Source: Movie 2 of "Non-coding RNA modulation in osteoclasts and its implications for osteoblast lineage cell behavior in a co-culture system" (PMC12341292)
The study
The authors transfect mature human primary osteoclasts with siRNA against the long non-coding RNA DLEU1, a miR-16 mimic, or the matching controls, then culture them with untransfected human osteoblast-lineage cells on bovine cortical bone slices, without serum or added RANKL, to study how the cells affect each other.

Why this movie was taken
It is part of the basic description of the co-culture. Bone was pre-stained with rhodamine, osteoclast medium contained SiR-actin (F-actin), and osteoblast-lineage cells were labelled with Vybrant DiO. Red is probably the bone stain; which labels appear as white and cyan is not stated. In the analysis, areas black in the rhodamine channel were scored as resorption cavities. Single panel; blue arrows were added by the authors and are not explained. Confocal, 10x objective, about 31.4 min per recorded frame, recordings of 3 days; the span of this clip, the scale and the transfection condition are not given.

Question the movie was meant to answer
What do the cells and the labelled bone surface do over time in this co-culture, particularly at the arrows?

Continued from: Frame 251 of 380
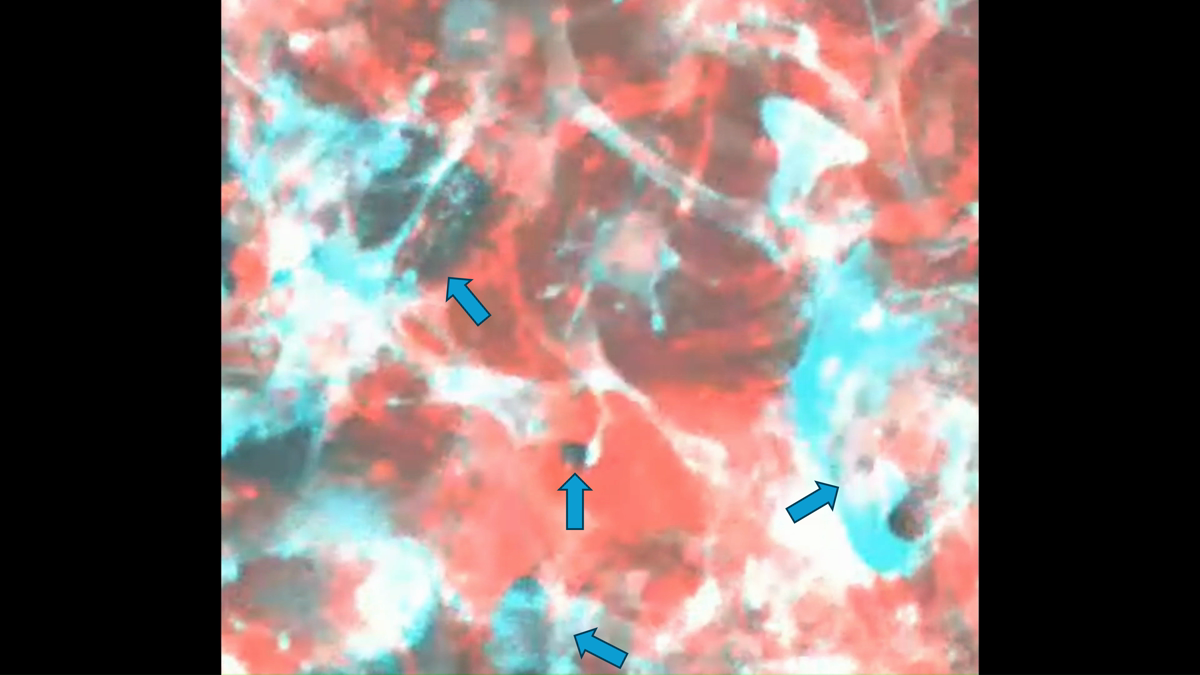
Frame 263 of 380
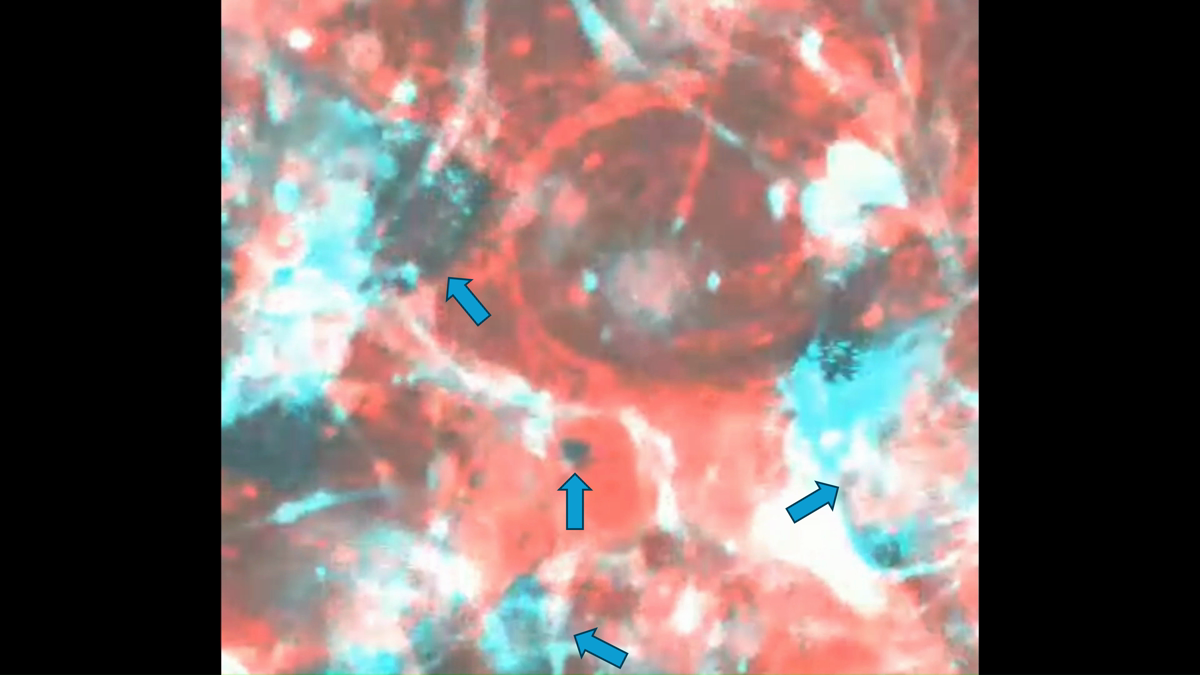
The right-arrow osteoclast keeps reshaping over bone it has eroded. Its upper end quickly pulls back, exposing a depleted patch, partly spreads again, then withdraws further; beneath and around it the strongly depleted area more than doubles. Its lower part first opens the pit wide, then covers most of it. Excavation thus extends beyond the pit, and masking again explains the apparent closure.

The upper-left osteoclast loses the process dividing its two cavities, which now join, while its sheet spreads over part of the older one. Near the lower-left margin, the thick actin band persists, then breaks into patches late, suggesting sealing-zone disassembly rather than the travel I proposed.

In the rounded dull area, the irregular cell soon loses its new processes, leaves detached beads and becomes a pale disc. This weakens my argument against death; detachment or rounding is also possible. The triangular cell beside that area rounds up late. Beside the central arrow, the branched cell reorganises into an arch over stained bone, while the tiny pit darkens and widens only slightly further.

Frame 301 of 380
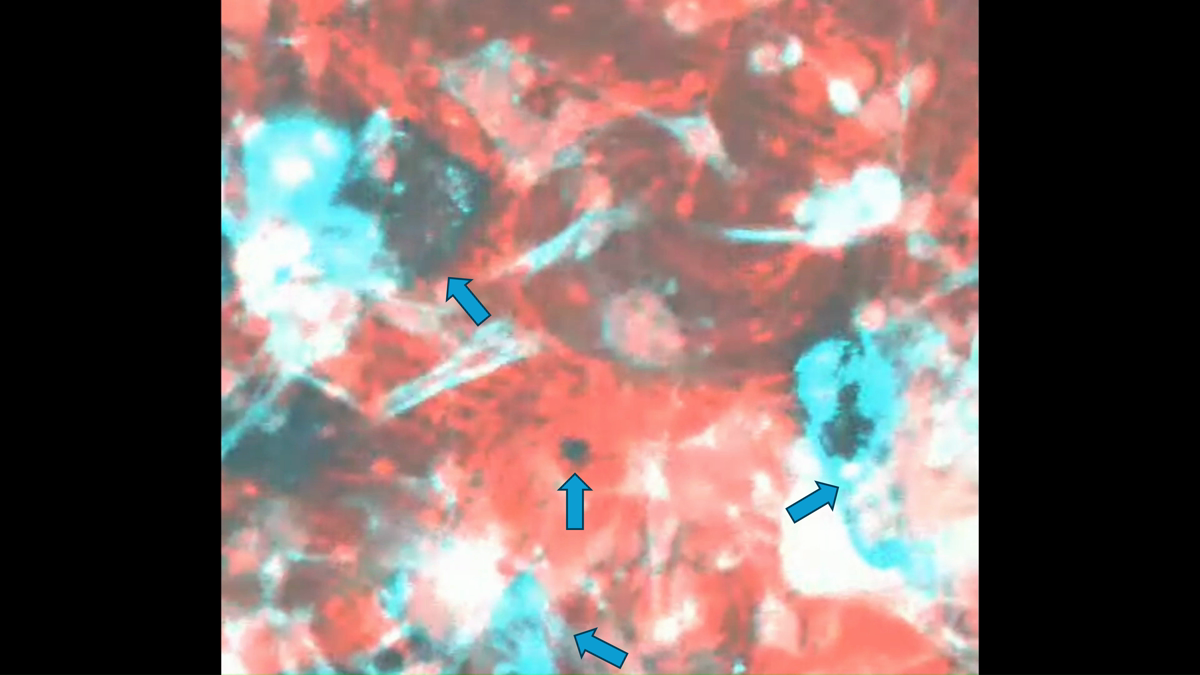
The upper-left osteoclast re-forms a dense body on its excavated site and probably resumes resorption there. Its mottled sheet soon condenses into continuous label with a sharp edge facing the cavity, then partly parts again. The arrow-side outline barely moves, but stain beneath and beside the dense body keeps falling, and the strongly depleted area grows by more than half. Dense actin over bone that is losing stain fits a ruffled border at work, though removal of stained material lying on the bone would look similar.

The right-arrow osteoclast keeps a steady depleted area under its upper body, where a small dark patch becomes a long opening encircled by label: a sheet opening over bone already eroded. Newly depleted bone appears below it. Stain signal returns over the older lower pit, so a stain-bearing cell or debris must cover it, beside a very densely labelled cell spreading at this end.

The triangular cell flattens, then extends a long process across the rounded dull area, so its rounding was reversible. Around the central arrow, the branched cell leaves and slender cells realign over stained bone; the tiny pit grows a little early, then holds. After a stretch without any visible change, everything shifts together, so a gap in the recording probably exaggerates the last step's speed.

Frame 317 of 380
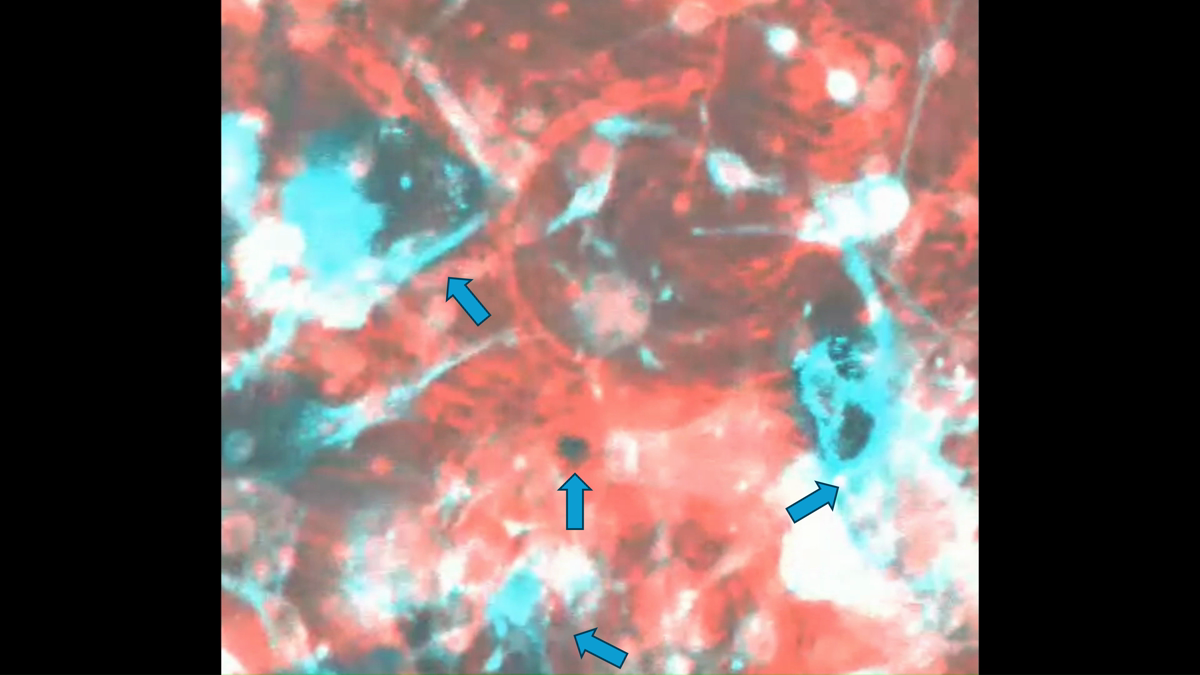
The upper-left osteoclast consolidates on its excavated site. Its separate lobes first merge into one dense body with a sharp edge against the depleted bone. It then contracts away from its upper end, uncovering more bone with little stain, which supports the idea that erosion extended beneath it. The depleted area grows by only about a tenth, so any digging under the dense body has slowed. A tapered process advances along the arrow-side rim; it may be the osteoclast's own, gripping the margin, or a slender neighbour lying along the wall. No closed actin ring forms.

The right-arrow osteoclast divides its long opening with patchy cell label, leaving a smaller oval and a perforated upper end. The depleted area beneath hardly changes, so a sheet is shifting over already eroded bone. The lower pit stays covered by material that carries bone stain.

Slender cells in the rounded dull area shorten, and a spindle cell below the upper-left osteoclast stretches into the neighbouring cavity, perhaps osteoblast-lineage cells exploring eroded bone. The central pit stays unchanged. Many cells again change together after a still stretch, so their speeds are unreliable.

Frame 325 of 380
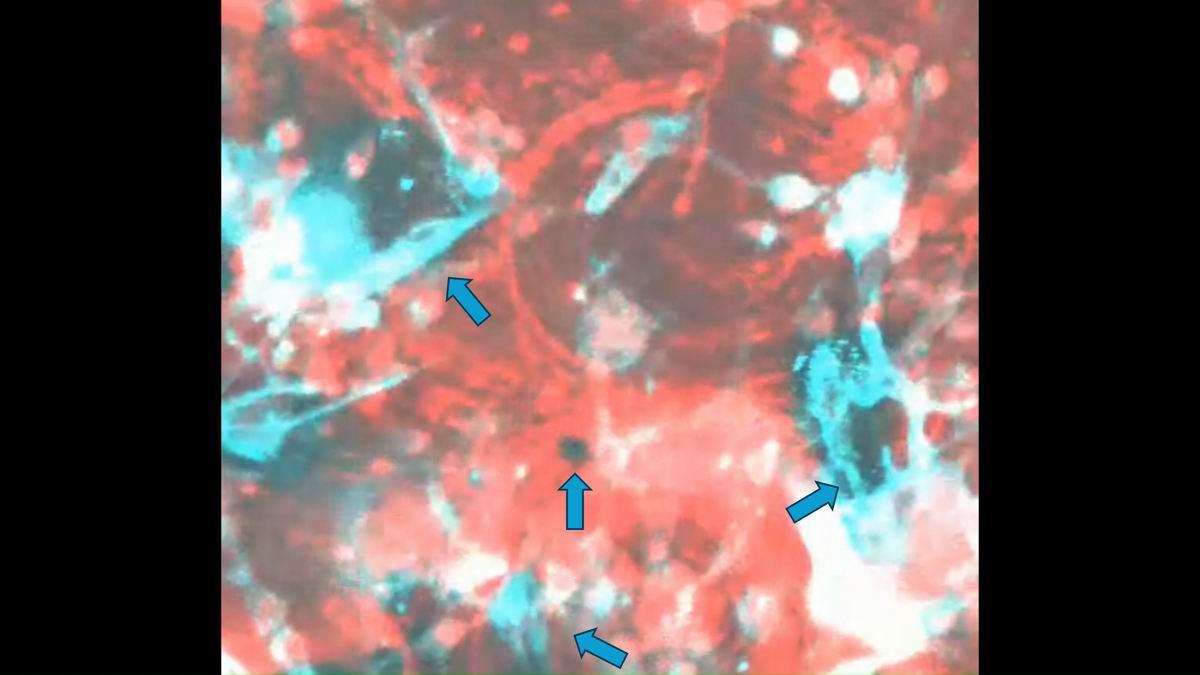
A process along the upper-left cavity's arrow-side rim strengthens while the osteoclast's main body contracts. The process first broadens, then becomes a straight, dense band reaching the cavity corner. It is probably under tension, whether it belongs to the osteoclast or to a slender cell stretched along the wall. The body pulls down from its upper end, baring more depleted bone. The total depleted area does not grow and no ring closes, so this looks like repositioning for now.

The right-arrow osteoclast's sheet breaks into strands, and its lower opening widens to show dark bone with stained material on the far side. Depleted bone between the upper area and the lower pit increases by more than half. Either the cell has uncovered bone eroded earlier or it is still digging here.

Below the upper-left osteoclast, the spindle cell withdraws its long tip and its body opens into a loop, leaving stained bone along its path. In the rounded dull area, a slender process retracts and one cell rounds up ahead of a thin trailing fibre, as migrating cells do. Two others now form one elongated profile, by overlap or stretching. The central pit stays unchanged. These changes arrive in two jumps, so rates remain uncertain.

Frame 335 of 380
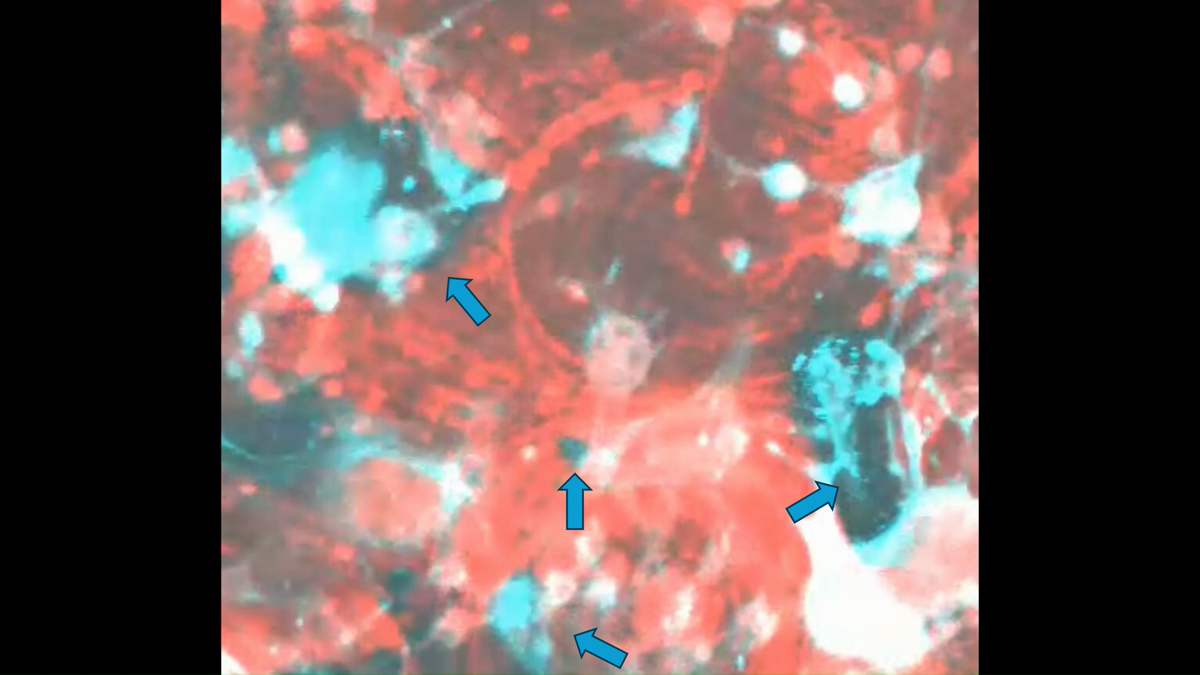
The grip on the upper-left rim is given up. The dense arrow-side band first thins to a cord still anchored at the cavity corner. The cord then parts, leaving a stub there while a rounded lobe forms beside the osteoclast's main body, as expected when a tensioned process loses adhesion and recoils. The lobe has its own pale core that carries bone-stain signal, unlike the osteoclast body, so it is probably a separate small cell, perhaps the one that had been stretched along the rim. Dark bone lies where the band ran, so erosion reached beneath it. The osteoclast body spreads back over part of the cavity without forming a ring and the depleted area does not grow, suggesting repositioning.

The right-arrow osteoclast withdraws its lower sheet to a thin crescent and reopens the lower pit, while its upper strand collapses into the body. The pit and the upper depleted area now form one long cavity. Much of this is re-exposure, although fresh erosion between them is possible. The stained material on the far side disappears, so it was overlying material rather than a pit edge.

The looped spindle cell breaks up or leaves, exposing depleted bone with faint fibres. In the rounded dull area, the elongated cell shortens into a triangle, showing its adhesions remain dynamic. The central pit does not enlarge.

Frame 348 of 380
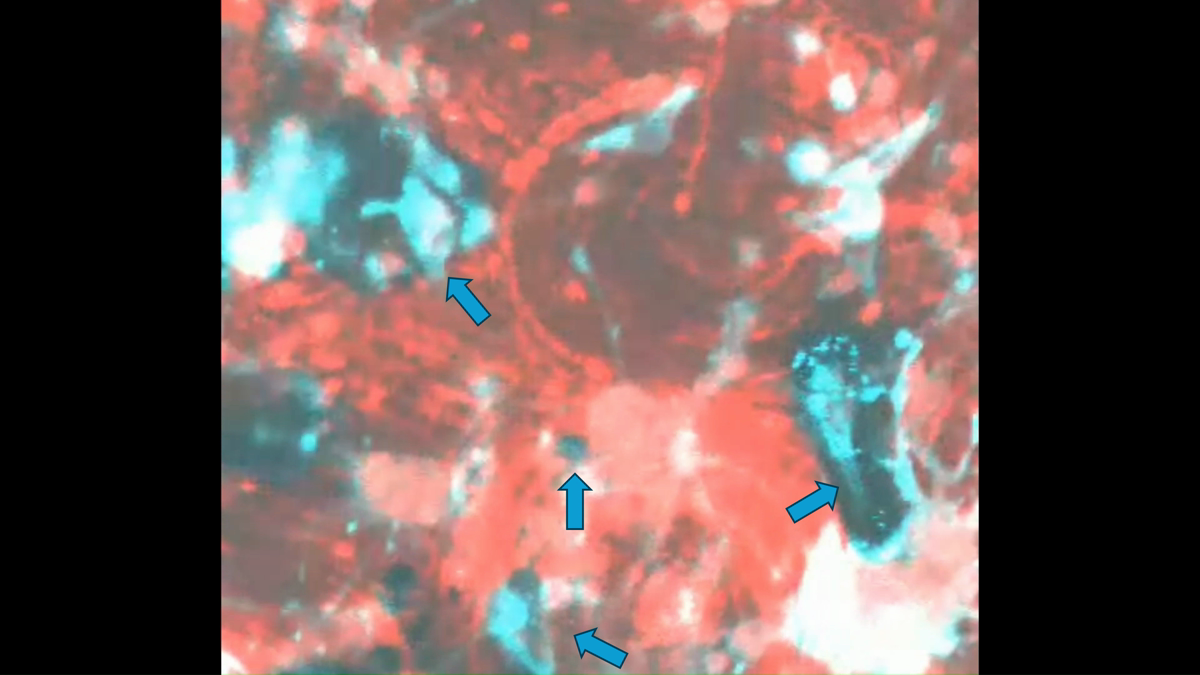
The upper-left osteoclast shrinks and uncovers most of its excavation. Its body first rounds up against the side lobe. The lobe, keeping its pale stain-bearing core, then swells into a ring-like mass and separates as a branched cell, one process pointing back at the shrinking osteoclast. Stain-depleted bone lies throughout the gap, confirming erosion beneath the main body. Osteoclasts can split in vivo [PMC7938889], so fission is possible, but the lobe already had its own core before the parting, so a second cell disengaging and moving away is more likely. The pale centre is the cell's own signal, not bone enclosed by a sealing zone.

The right-arrow osteoclast thins into strands, a speckled upper remnant and a narrow rim, while its pit's outline barely grows: detachment more than digging.

In the rounded dull area, the triangular cell spreads, then elongates along the margin. The pale disc sends points over the lower edge and merges onto pale cells over stained bone, weakening my suggestion of death. At the lowest arrow, the compact cell shifts and exposes depleted bone above it. The central pit stays unchanged.

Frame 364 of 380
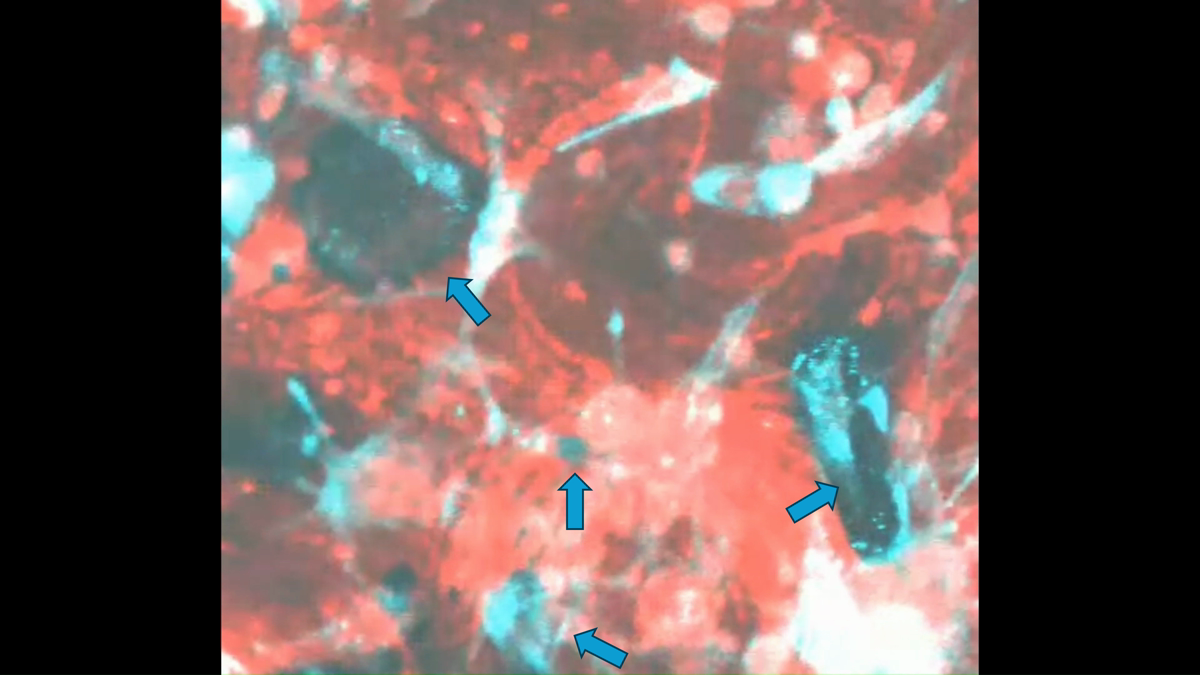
The upper-left site is being vacated, which reveals the full extent of its excavation. The osteoclast withdraws to the edge of the field, while the branched cell first stretches across the cavity, then pulls onto its rim. One broad, stain-depleted basin remains, with only speckled cell residue along its wall, probably left-behind adhesions or membrane. Under the osteoclast's former lower end, bone is mostly still stained apart from one tiny pit, so erosion was uneven beneath the cell mass.

The departing cell becomes a slender spindle gripping the rim with long, thin processes. That resembles an osteoblast-lineage cell and further weakens fission as its origin, though its lineage is unproven. A rounded body appears in the neighbouring dull area, approaches this spindle and disappears against it; passage underneath, uptake or fusion cannot be separated.

The right-arrow osteoclast loses part of its far margin with little pit enlargement, again favouring detachment. The lowest-arrow cell spreads back over its depleted patch, and the central pit stays unchanged.

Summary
Osteoclasts seal onto bone with F-actin, then secrete acid and cathepsin K beneath themselves, removing the rhodamine-stained surface. Times here are movie frames. The file holds about 78 distinct images, which at the stated interval would mean roughly 40 hours or more, and some images seem to be missing (frames 280–300 do not change).

At frame 1, thick bands, probably actin, enclosed mostly stained bone at the upper-left and right arrows. By frames 47–94, a central osteoclast migrated with a dense crescent front, leaving adhesive tethers on dulled bone. That bone never lost its stain as fully as the arrowed sites and dulled at the same pace as uncovered bone, so trench digging is not shown. The cell stopped around frame 140 and had fragmented or detached by frame 219.

The right-arrow osteoclast stayed in place. It exposed a pit by frame 173 and a second eroded area by frame 229. The two joined into one long cavity by frame 335, with repeated covering and uncovering. The upper-left osteoclast kept its ring until about frames 229–241. It then dismantled it, condensed into a dense body while the depleted area grew, and withdrew by frame 364, revealing a broad basin. Meanwhile slender cells, perhaps of the osteoblast lineage, visited cavities and stained bone without visible erosion of their own.

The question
The movie answers partly. Near-complete stain loss is concentrated at the arrows and one site at the left edge, so the arrows probably mark resorption events. At the upper-left arrow, a ring over stained bone (frame 1) gives way to depleted patches (frame 251) and one basin (frame 364). At the right arrow, a pit (frame 173) is partly masked (frame 251) and ends in a long cavity (frame 364). At the central arrow, a rounded body leaves a tiny pit that grows until about frame 271, then stops. At the lowest arrow, a depleted spot opens within the withdrawing cell's footprint (frames 99–116) and persists.

Bone stain also fades or dulls across much of the field, and dense cell cover can hide erosion, so its onset and rate are unclear. DiO does not appear as a separate signal, so lineage is uncertain. Without conditions or controls the movie shows no effect of DLEU1, miR-16 or cell communication.

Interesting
1. The upper-left ring enclosed largely stained bone for much of the movie, and strong depletion was first clear beneath its rim (frame 229). In other work pits begin at the centre of the ring and spread outward [PMC5482982], so this order would be unusual. Confidence is low, because dense label may mask the rim and interior. Depth-resolved imaging with separate channels and an acid-sensitive bone probe would test this.

2. The central pit appeared only as its rounded cover left (frames 192–203), in bone that had been fully stained, then roughly doubled in area before stopping. A pre-existing canal is therefore unlikely; a brief bout by a small osteoclast fits better. I am fairly confident that it grew, but unsure which cell made it. Electron microscopy of the slice and nuclear staining would help.

3. Small cells in or beside the cavities carry a core of bone-stain signal that travels with them (frames 99–241, 335–351), and one ended gripping the upper-left rim. They may have ingested stained matrix, or another dye may leak into this channel. Related co-cultures show osteoblast-lineage cells visiting pits more, and for longer, than trenches [PMC12266958], so reversal-like cells are possible. Confidence is low. DiO imaging with spectral separation and protease inhibitors would test it.

